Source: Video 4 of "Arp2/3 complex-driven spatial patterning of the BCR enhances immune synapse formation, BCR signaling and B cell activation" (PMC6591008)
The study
The authors film B cells meeting antigen on the surface of live antigen-presenting cells (APCs), and test what the Arp2/3 complex, which nucleates branched actin, does in B cell receptor (BCR) organisation and signalling. They deplete Arp3 with siRNA or inhibit the complex with a drug.

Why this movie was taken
It is the control for the Arp3 siRNA movie. A20 D1.3 mouse B-lymphoma cells, whose transgenic BCR recognises hen egg lysozyme (HEL), were transfected with control siRNA and added to COS-7 cells acting as APCs. The COS-7 cells express mHEL-GFP, a transmembrane HEL antigen fused to GFP (white); brighter means more antigen. The B cell itself carries no described fluorescent label. Spinning disk microscopy of the B cell-APC contact site, one image every 12 s, played at 120X real speed. Four representative cells are included, apparently one after another; the first usable frame is dark with no cell or clock. The printed clock appears to be min:s and reads 12:36 in the last frame. No scale is given.

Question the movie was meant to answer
How is the antigen distributed at the contact site of control B cells, and does this change over time?

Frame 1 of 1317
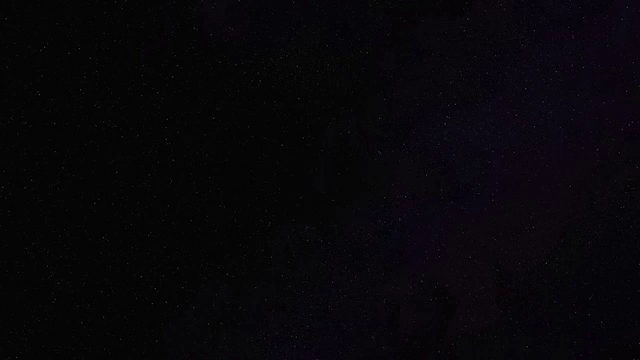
The system is an immune synapse between two living cells: an A20 D1.3 B cell, whose transgenic BCR binds hen egg lysozyme, and a COS-7 cell displaying that antigen as the transmembrane fusion mHEL-GFP. Because the antigen sits in a fluid membrane, BCRs that bind it can drag it along, so GFP brightness should report where antigen is gathered, and indirectly where engaged BCRs are, although the B cell itself is unlabelled.

From other work, B cells probing an APC are known to form small BCR-antigen microclusters, which trigger signalling, then grow, merge and move inward to form a central cluster (cSMAC). Actin probably drives much of this: Arp2/3 nucleates branched filaments that push out membrane protrusions and feed retrograde flow, which can carry microclusters toward the centre. Control siRNA should leave Arp3 in place, so these cells set the baseline for antigen gathering against which Arp3 depletion is judged.

No contact has been shown yet. The frame is nearly black, with no cell, clock or contact site, and the faint specks and haze that appear only after tenfold brightening cannot be read as antigen microclusters. The starting distribution of antigen therefore remains unknown.

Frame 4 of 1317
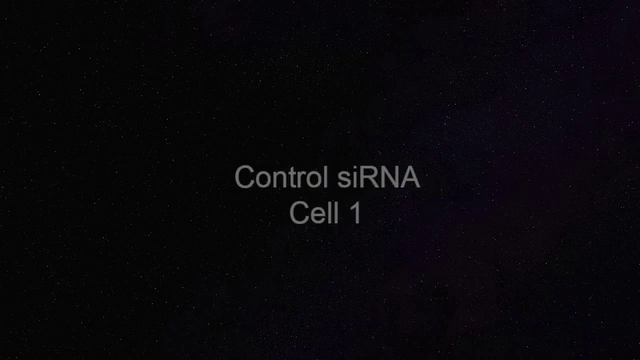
No B cell or APC is in view yet, so this interval adds nothing about how antigen is distributed; a title card reading "Control siRNA, Cell 1" has come up over the same dark background. The specks and haze stay in place behind the lettering, which supports the earlier view that they belong to the title backdrop and are not mHEL-GFP on a COS-7 membrane.

The card does settle which system comes next: the first of the control B cells, which received non-targeting siRNA and so should still have Arp3 and a working Arp2/3 complex. If branched actin helps BCRs gather antigen, this cell should show it, probably as scattered mHEL-GFP microclusters that merge and move inward over minutes. That is an expectation to test against the coming frames. It is also one cell, so its behaviour will need to recur in the others.

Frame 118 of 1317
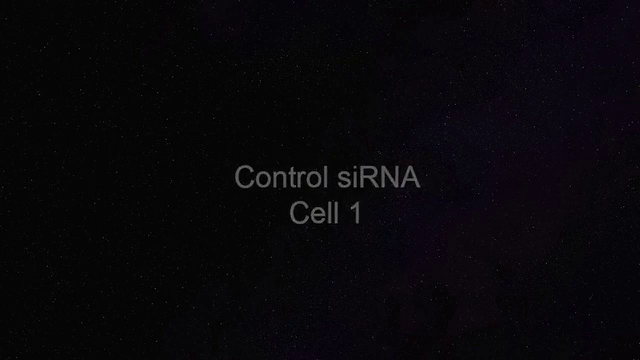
The B cell and its APC have still not been shown, so nothing can be said yet about how antigen is distributed. The "Control siRNA, Cell 1" title brightened, held and is now fading out, and no clock has run, so no biological time has been recorded and the roughly 114 frames that passed are not part of the cell's response.

The next image matters because it fixes the baseline. If mHEL-GFP is first seen spread fairly evenly over the COS-7 membrane, any later gathering can be credited to the B cell during the recording. If it is already punctate, the BCRs have probably begun clustering antigen before imaging started, although uneven antigen on the COS-7 surface itself, such as in ruffles or vesicles, could look similar. Movement and merging of the spots over successive 12 s images would help separate these.

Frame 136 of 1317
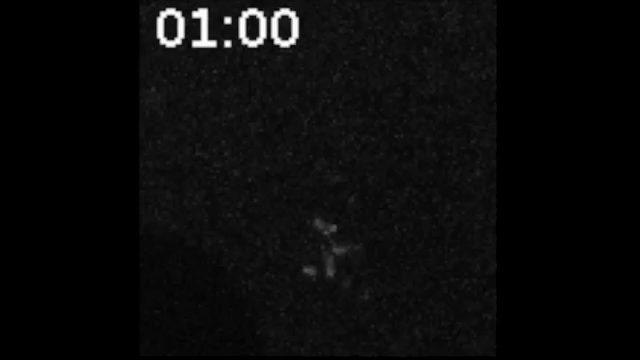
The B cell has probably just made its first antigen-gathering contacts with the COS-7 cell. For the first 36 s mHEL-GFP stays dim and nearly even over the APC membrane, apart from a darker corner that is probably beyond the APC's edge, and only faint patches come and go. This is the even baseline hoped for, so later gathering belongs to the recording. At 0:48 a few weak spots appear, and by 1:00 they have become several brighter spots and short bars, all within one small patch.

BCRs are probably trapping antigen as it diffuses into the contact, which could build microclusters within one or two 12 s intervals. The bar shapes suggest antigen captured along thin B cell protrusions, possibly Arp2/3-dependent, though actin is not labelled. Membrane folding or moving into focus could also brighten the patch. Merging or inward movement cannot be judged yet.

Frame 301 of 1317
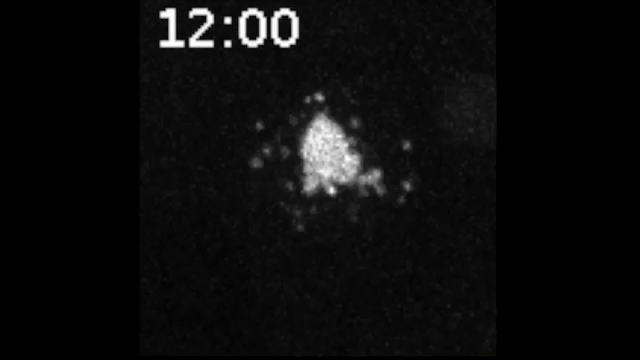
The B cell has gathered its scattered antigen into one central cluster, reaching a cSMAC-like pattern late in this interval. By 1:48 mHEL-GFP microclusters already dot a much wider contact, so BCRs have engaged antigen well beyond the first patch, probably as the B cell spread over the APC. By 4:36 some have joined into bars, by 6:36 the central ones form a ragged, branching mass, and by 8:24 the core is compact with arms. From about 10:48 more than 90% of the clustered antigen sits in the two largest clusters, the threshold used elsewhere for a cSMAC (PMC8076898).

Clustered signal climbs steeply until about 6:30 and then barely rises, while the area it covers shrinks by about a quarter by 12:00. Capture is therefore mostly early, and the later brightening is mainly packing. The free membrane dims by about half in the first 5 min, perhaps partly because antigen is being drained, though bleaching could contribute.

About two-thirds of the outlying spots that can be followed from 1:00 to 8:00 move inward, probably carried by actin retrograde flow; myosin or microtubule motors could also pull, and none is labelled. A thinning ring of spots remains at 12:00. Antigen internalisation is not shown.

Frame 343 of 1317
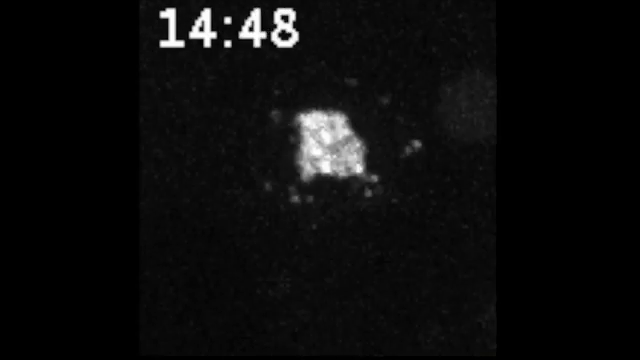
The B cell is now mostly maintaining and tightening its central antigen cluster while the ring of outlying microclusters thins. One bright patch beside the cluster, still separate at 13:24, touches its edge by 13:48 and is no longer distinct at 14:24. This is a clear sign that the cSMAC grows by taking in microclusters, probably pulled by actin flow. The side arm of 12:00 breaks up by about 12:36, and roughly half as many separate spots remain by 14:24, although a few faint ones are still present or reappear near the margin at 14:48. Some may have merged, while others may have dispersed or left focus.

Total clustered signal rises only about 5% here, so the edge adds little new antigen, perhaps because nearby mHEL-GFP is depleted or the B cell is probing less.

The cluster's outline keeps shifting, from tapered at 12:00 to notched at 13:24 and blocky by 14:48. Its brighter and dimmer patches suggest that merged antigen does not fully mix, although membrane folds could look similar. Internalisation remains unproven.

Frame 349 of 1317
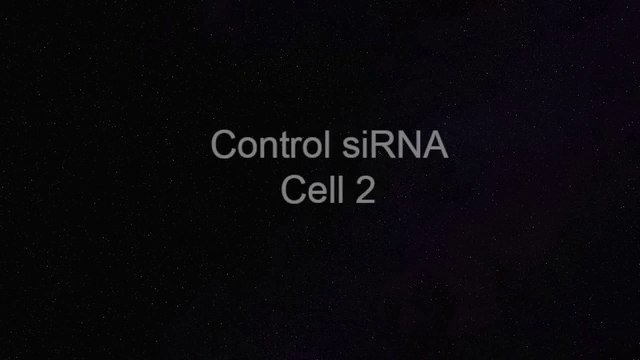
The first control B cell's recording ends with its antigen still held in one large central cluster, and the cut to the "Control siRNA, Cell 2" title adds no biological time. The loss of mHEL-GFP signal here is therefore an edit and says nothing about dispersal or internalisation. At 14:48 a few dim microclusters still lay outside the cluster, so gathering was nearly, but not fully, complete.

The second B cell now tests whether that sequence is typical of cells that should retain Arp3. If BCR capture and actin-driven transport work the same way, scattered microclusters should again merge into a central cluster within roughly 10 min. The pace could still differ, since antigen density on the COS-7 cell and the moment of first contact probably vary between pairs.

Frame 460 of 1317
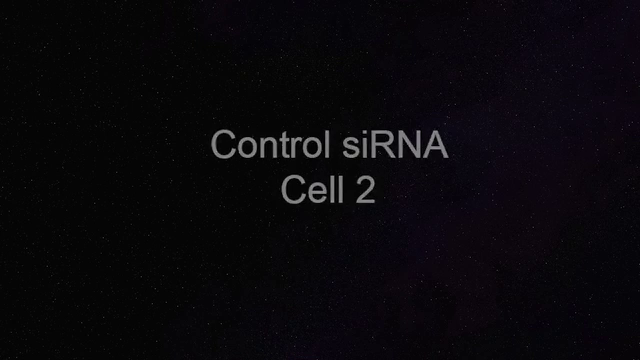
The second control B cell has not been shown yet, so this interval adds nothing about antigen distribution. The "Control siRNA, Cell 2" title brightened, held and is now fading, with no clock running, so no biological time has passed for either cell.

The useful test comes with the first image of the new pair. If mHEL-GFP is again nearly even over the COS-7 membrane, this B cell too will have been caught before it gathered antigen, and its pace can be compared with the first cell's, where spots appeared at about 0:48 and a compact central cluster by 8:24. If microclusters are already present, contact probably began before recording, and the clock will not mark time since first contact. In that case the order of events, from scattered spots to merging to one cluster, would be a fairer comparison than the minutes taken.

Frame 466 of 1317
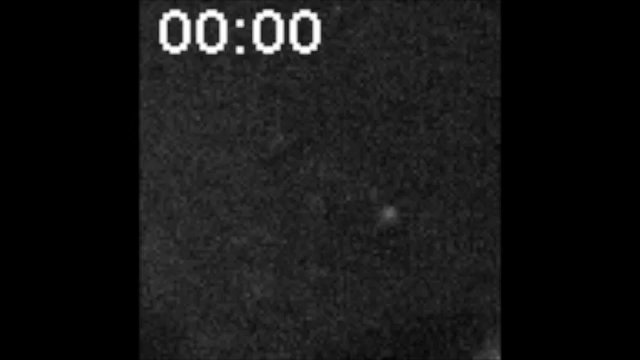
The second COS-7 cell still carries its antigen almost evenly at 0:00, so this B cell too has been caught before any substantial gathering. mHEL-GFP forms a dim, finely grained sheet, with one small bright spot near the middle and a few patches barely above the noise.

That spot could be a first microcluster, where BCRs on a single protrusion have already trapped antigen. It could equally be an mHEL-GFP vesicle or membrane ruffle belonging to the APC, and one time point cannot separate these. A B cell microcluster should soon gain neighbours and later join them, whereas an APC vesicle would probably move or fade independently. The brighter patch at the far corner of the field is probably unrelated APC membrane or a neighbouring cell.

Since the baseline resembles the first cell's, timing can be compared roughly, although the unlabelled B cell leaves the moment of first touch uncertain.

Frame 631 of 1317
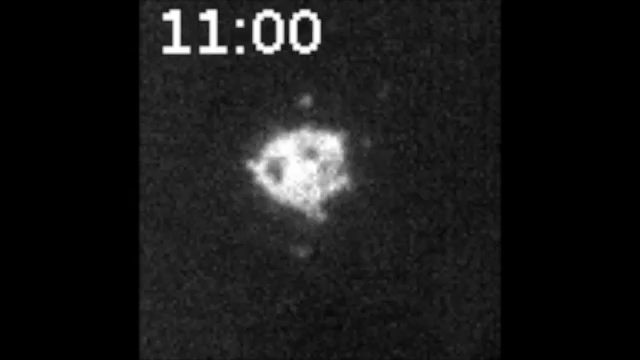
The second control B cell also gathers its antigen into one compact cluster, so the cSMAC-like sequence recurs, although its core becomes compact a few minutes later than the first cell's. The lone mHEL-GFP spot of 0:00 brightens steadily and gains neighbours from 0:12, which favours an early BCR contact over an independent APC vesicle. A separate microcluster appears well outside this group at 1:24, glides toward it over the next 40 s and joins the contact as the patches fill in around it, a direct view of inward transport. By 3:36 spots have become arcs and bars, and by 5:36 patches span a roughly round contact. These enlarge and touch by 7:24, form a lobed mass with trailing arms by 9:12, and become compact by 11:00, leaving a few faint outliers.

After the first minutes individual patches show little consistent inward drift, so much of the joining comes from patches growing until they meet. The antigen's spread around its centre still falls by about a third between 3:36 and 11:00, probably through actin flow or contraction. Clustered signal more than doubles over the same time, so the B cell keeps capturing antigen while rearranging it. The two dim holes could be unfilled gaps or places where the membranes separate; they do not show antigen uptake.

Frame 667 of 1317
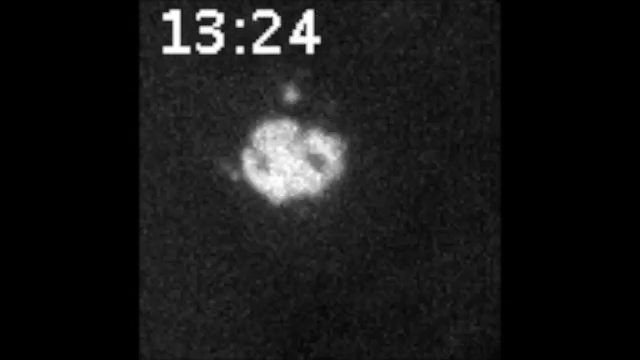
The second B cell is now holding its antigen cluster rather than building it, but the cluster is still being actively reworked. The mHEL-GFP mass stays about the same size from 11:00 to 13:24 with little gain in brightness, while lobes and notches change between images. The dim holes shift too: the smaller one fills by about 12:12, the larger one persists but changes shape, and a new gap opens on the opposite flank by 13:00. Such turnover suggests remodelling of the membrane contact or of the actin beneath it, rather than fixed gaps left by incomplete merging.

The outliers behave differently. One faint microcluster drifts closer to the cluster and flickers, is still faintly present at 13:12 and is not distinct at 13:24, either absorbed, dispersed or out of focus. Another stays outside: it is drawn out as a thin streak at 11:12–11:24, returns as a spot, is reached by an arm of antigen at 13:00, and is separate again by 13:12. A B cell protrusion or membrane tether probably holds or delivers this antigen, so inward transport is not uniform. Internalisation is still not shown.

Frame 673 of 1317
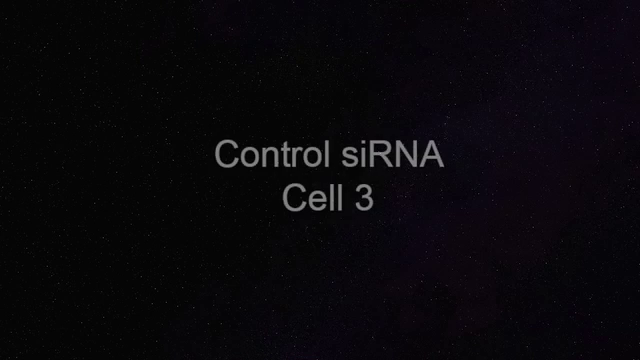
The second control B cell's record ends with its antigen still held in one lobed central cluster, and the "Control siRNA, Cell 3" title that replaces it adds no biological time. The last image, at 13:24, keeps a gap inside the cluster and a separate microcluster outside it, so gathering was again nearly, but not fully, complete.

Two control cells have now followed the same order: near-even mHEL-GFP, scattered microclusters, merging patches, then one compact mass. Which was quicker depends on the step timed. The first cell's core was compact earlier, at about 8 min against 11 min, but its ring of outliers kept it below 90% of clustered antigen in two clusters until 10:48, whereas the second cell had linked that much by about 7 min. The shared order suggests a common mechanism, probably BCR capture followed by actin-driven inward transport, while the differing pace could reflect antigen density or how widely each B cell spread. Neither cell shows that Arp2/3 is responsible; that needs the Arp3-depleted comparison. The third cell can test whether the order holds and whether stray microclusters commonly persist.

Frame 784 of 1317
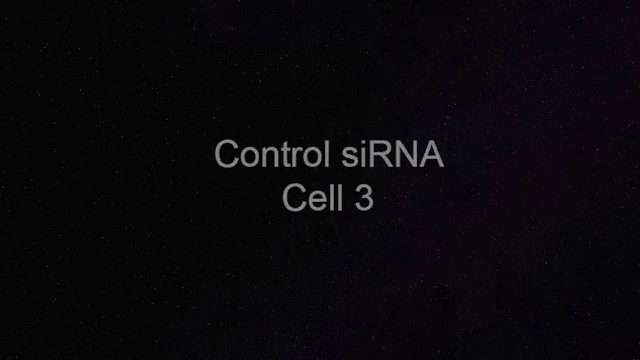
The third control B cell and its COS-7 partner have not been shown yet, so antigen distribution is still known only from the first two pairs. The "Control siRNA, Cell 3" title brightened, held and is now fading with no clock running, so no biological time has passed.

The coming pair can separate two readings of the different paces seen so far. If the B cell's own transport machinery sets the pace, the time from first microclusters to one compact cluster should vary even between contacts that begin alike. If the delay lies mainly in making contact, a later start should simply shift the whole sequence. The brightness of mHEL-GFP on the COS-7 membrane at 0:00 will also be worth noting, because denser antigen would probably let BCRs build microclusters sooner, provided the display scaling is the same for each cell, which is not stated.

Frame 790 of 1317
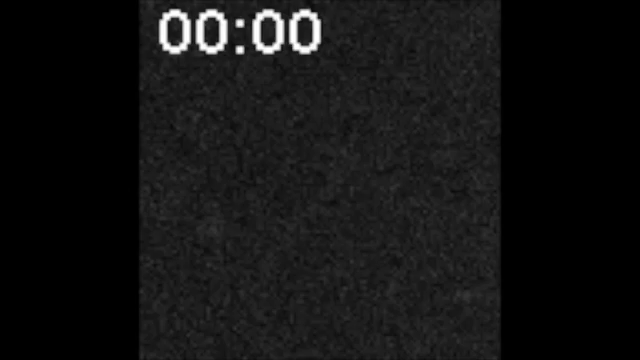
The third COS-7 cell presents its antigen as a dim, even sheet at 0:00, so no BCR-driven gathering is detectable yet. mHEL-GFP shows only fine grain, with slightly lighter smudges that barely exceed the noise, and it lacks even the lone bright spot that the second pair had at this time. The B cell has therefore either not touched this membrane or touched it too recently to trap a visible amount of antigen; being unlabelled, it cannot show which.

An even start matters because free diffusion in the APC membrane probably keeps mHEL-GFP mixed until receptors hold it in place. All three pairs now begin without substantial clusters, so clusters that form later can again be credited to the recorded period. The useful measure here will be the time from the first persistent microclusters to one compact mass, which depends less on when contact began than the clock does.

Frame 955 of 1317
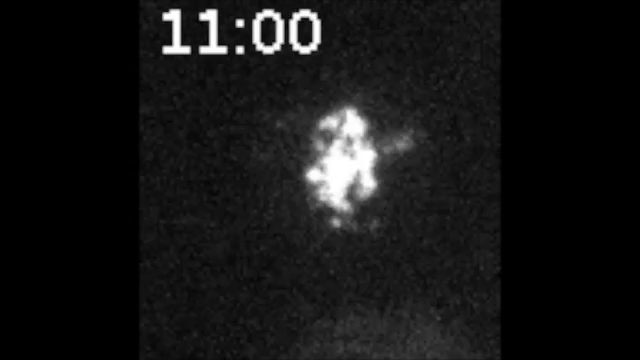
The third control B cell links its antigen early but does not pack it fully. At 0:24–0:36 its BCRs trap mHEL-GFP at two separate sites, probably where opposite edges of the B cell touch the APC. Spots at one site fuse into a dense bar by about 1:00, and by 1:48 the two sites have closed to roughly half their separation as microclusters fill the contact between and around them. By 3:36 the footprint is smaller and spots have become arcs and bars, with more than 90% of the clustered antigen already in the two largest linked patches. A looped network with one dense block at 5:36 fills in by 7:24, and change then slows. At 11:00 the mass is narrower but still notched, with a faint side arm and stray spots beyond one end.

Most outlying spots that can be followed in the first 8 min move inward, so actin flow or contraction probably draws the patches together, and the loops suggest microclusters joining end to end before the gaps close. Cell two had its first spot no later than this cell, yet linked its antigen minutes later, so a later first contact cannot explain the difference. Cell two's membrane also looked brighter, so low antigen density is an unlikely reason, provided display scaling is the same; spreading or transport speed may matter more. The densest regions are saturated, so antigen gain there cannot be judged.

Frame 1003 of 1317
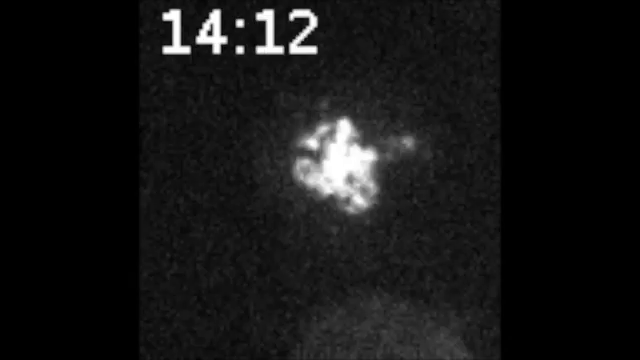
The third B cell is now reshaping its gathered antigen more than adding to it. The elongated mHEL-GFP mass becomes shorter and broader, and the stray microclusters beyond one end sit against its edge by 12:36 and are no longer distinct at 13:12, so they were probably drawn in, although dispersal is possible.

Joining is also reversible. A lobe on one flank rounds up as a nearly separate spot at 11:36–12:00, then reconnects around a small gap by 13:12. At that time a bar at the opposite end is almost detached, but it is linked again by 14:12. The merged antigen therefore behaves as linked patches rather than one solid cluster, probably because actin forces and shifting membrane contacts keep pulling on it; membrane folds moving through focus could contribute.

The faint side arm persists throughout, perhaps where a B cell protrusion holds antigen outside the main inward transport. As in cell two, gaps alone do not show antigen uptake.

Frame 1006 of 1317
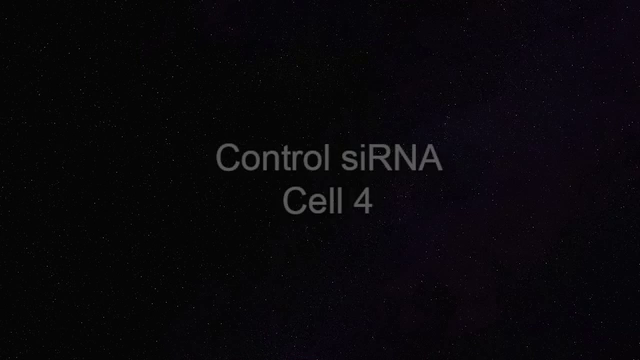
The third control B cell's record ends with its antigen still gathered in one central mass, and the cut to the "Control siRNA, Cell 4" title adds no biological time. At 14:12 the mHEL-GFP mass is deeply lobed, with gaps near its margins and a faint spot still held off to one side, so gathering was again nearly, but not fully, complete.

This cell linked its patches sooner than the first two, within about 3–4 min, but they never became as compact as the first cell's cluster. Joining and compaction may therefore be partly separate steps, the first needing BCR-bound patches to meet and the second probably needing sustained actin flow or contraction.

All three control cells have gone from near-even antigen to microclusters to a central mass. The fourth can test whether that order holds again, and whether compaction varies as much as pace.

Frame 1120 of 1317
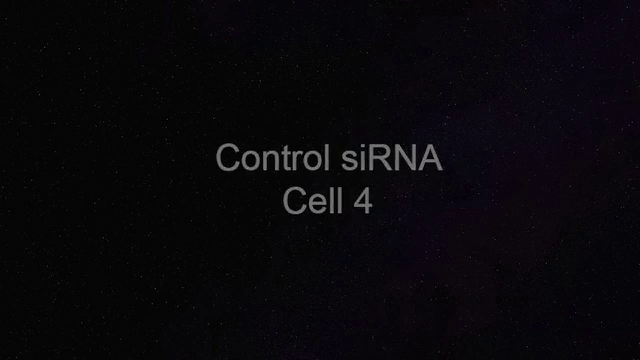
The fourth control B cell and its COS-7 partner have not been shown yet, so antigen distribution is still known only from the first three pairs. The "Control siRNA, Cell 4" title brightened, held and is now fading with no clock running, so no biological time has passed.

The coming pair can test whether joining and compaction are partly separate steps. If they are, BCR-bound mHEL-GFP patches could link within several minutes yet stay lobed, as in cell three; if compaction simply follows joining, a tight mass should form soon afterward, as in cell one. The background puts this record's end at 12:36, earlier than the 13:24 to 14:48 of the others, so a looser final cluster might only mean less time. Comparison at matched intervals after the first persistent microclusters would be fairer than comparison of last images.

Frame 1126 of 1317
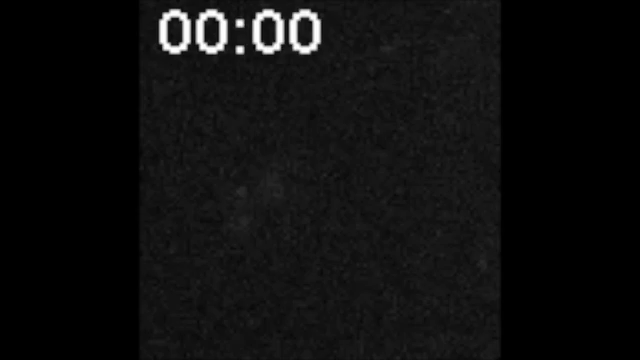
The fourth COS-7 cell shows its antigen dim and almost even at 0:00, with only a hint that a B cell may have begun to touch it. mHEL-GFP forms a faint sheet, apart from two or three weak smudges grouped near the middle of the field, barely brighter than the grain around them. If these are first contacts, BCRs on a few neighbouring protrusions have probably just started to trap diffusing antigen; slight APC ruffles or vesicles beneath the membrane would look the same.

The group predicts something testable: true BCR microclusters should brighten in place and gain neighbours within a few 12 s images, as the lone spot in cell two appeared to do. All four pairs now start without substantial clusters, so the even baseline is shared, and any central mass that forms here can be credited to the recorded period.

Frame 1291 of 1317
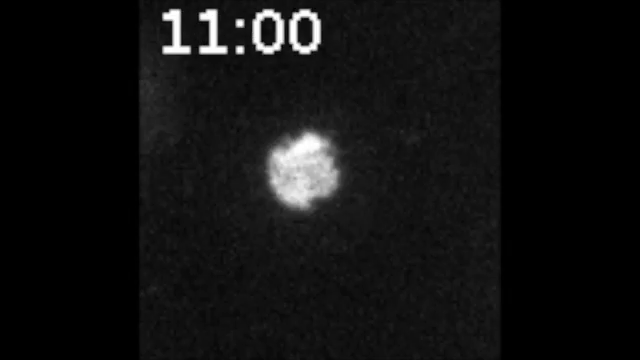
The fourth control B cell gathers its antigen into the tidiest central mass of the set. The weak smudges of 0:00 become clear spots by 0:12–0:24 and gain neighbours with each image, which favours those being first BCR contacts, and by 1:48 mHEL-GFP microclusters and short bars fill their area. By 3:36 many have joined into an open loop with outlying spots, and more than 90% of the clustered antigen already lies in the two largest linked patches. At 5:36 the loop still surrounds a clear gap with the remaining spots on one side; these have joined by about 6:00, the gaps are mostly closed by about 8 min, and a slower last phase leaves a nearly round disc at 11:00, without obvious outliers.

Joining thus precedes compaction, and here compaction follows within minutes. Most of the clustered signal accumulates in the first 5 min and rises only modestly afterward, while most outlying spots that can be followed move inward. This is consistent with early capture, then actin flow or contraction packing BCR-antigen complexes together. The cluster also shifts sideways by about half its own width between 5:36 and 11:00, perhaps because the B cell moves over its APC with its antigen.

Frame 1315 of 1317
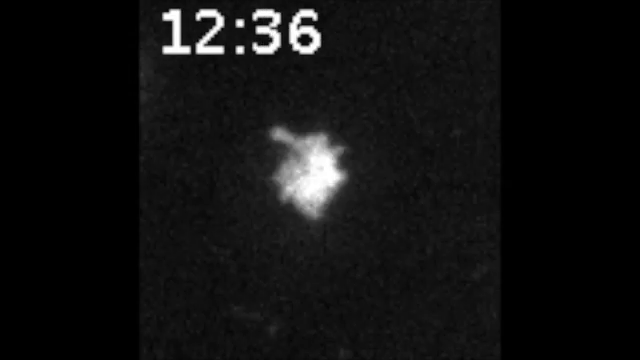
The fourth B cell does not keep its antigen in a tidy disc; it reshapes the cluster abruptly in the last minute. The disc stays nearly round to 11:36, then mHEL-GFP concentrates toward one flank, which bulges by 11:48–12:00. By 12:24 an arm projects from the opposite side, and at 12:36 it is thin and knob-ended while the rest of the margin is ragged. Total clustered signal changes little, so antigen is being redistributed rather than lost. Compaction therefore seems partly reversible, although the record ends too soon to show whether this shape lasts.

The arm is probably BCR-bound antigen on a B cell protrusion or membrane tether pulled from the cluster. A focus shift could contribute, since a distant haze fades as faint specks appear elsewhere; these specks are not clearly new microclusters.

All four control cells thus gather near-even antigen through microclusters into one dynamic central mass. Actin probably drives this, but Arp2/3's role requires the Arp3-depleted cells, and antigen uptake is not shown.

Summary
The B cell uses its BCRs to trap mHEL-GFP diffusing in the COS-7 membrane, then draws the trapped antigen together. Four control B cells were recorded, and all began with antigen dim and nearly even at 0:00, apart from a few weak spots. Persistent microclusters grew from 0:48 in cell one, from a single spot already present at 0:00 in cell two, and from 0:12–0:24 in cells three and four. They spread over a wide contact, joined into bars, arcs or loops, and packed together. More than 90% of clustered antigen was in one or two linked clusters by about 3 min in cells three and four, about 7 min in cell two and 10:48 in cell one, whose outliers lingered. The central mass was compact at about 8:24 in cell one, 11:00 in cell two and about 8 min in cell four; cell three's stayed lobed to 14:12. Every mass kept changing shape afterward, and cell four's disc became ragged with a thin arm by 12:36.

Outlying spots mostly moved inward in cells one, three and four; in cell two patches also grew until they met. From other work, Arp2/3-dependent actin flow carries BCR-antigen clusters inward (PMC8076898), and contractile actomyosin arcs can too (PMC9142150). The movie labels neither actin nor BCR, so it shows the gathering but not its motor.

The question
In control B cells, antigen does change over time: it goes from nearly even, through scattered microclusters, to one bright central mass within roughly 7–11 min, usually with a few microclusters left outside. The movie answers this clearly for these four cells. Even starts are seen before frame 136 and at frames 466, 790 and 1126; gathering by frames 301, 631, 955 and 1291; and the end states at frames 343, 667, 1003 and 1315.

It answers only partly how typical this is, because the cells were chosen as representative. It cannot by itself show that Arp2/3 is needed. In the companion Arp3 siRNA movie, microclusters form but none of the four cells ends with 90% of its clustered antigen in two clusters, which fits a role for Arp2/3 in gathering more than in capture.

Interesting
1. Joining and compaction may be separate steps. Cells three and four linked nearly all their antigen by about 3 min, yet cell four needed some 5 min more to become compact and cell three never did. Compaction may need sustained actomyosin force. I am fairly sure of the order, though limited resolution could make close patches look joined, and unsure of the cause. Imaging F-actin while inhibiting myosin II, early or late, would test it.

2. The central cluster behaves like linked patches. Gaps open, fill and shift in cell two (11:00–13:24), and lobes part and reconnect in cell three (11:36–14:12). Merged antigen may not mix freely, or the membranes may separate locally. I am confident of the remodelling but not its basis. FRAP of mHEL-GFP with a membrane label would help.

3. Some antigen escapes inward transport. An outlier in cell two stretches into a streak and is touched by an arm, a side arm persists in cell three, and a knob-ended arm appears in cell four within the last images. These may be B cell protrusions or membrane tethers, possibly sites where antigen is pulled out. This is a guess; labelling both membranes and imaging in 3D would test it.

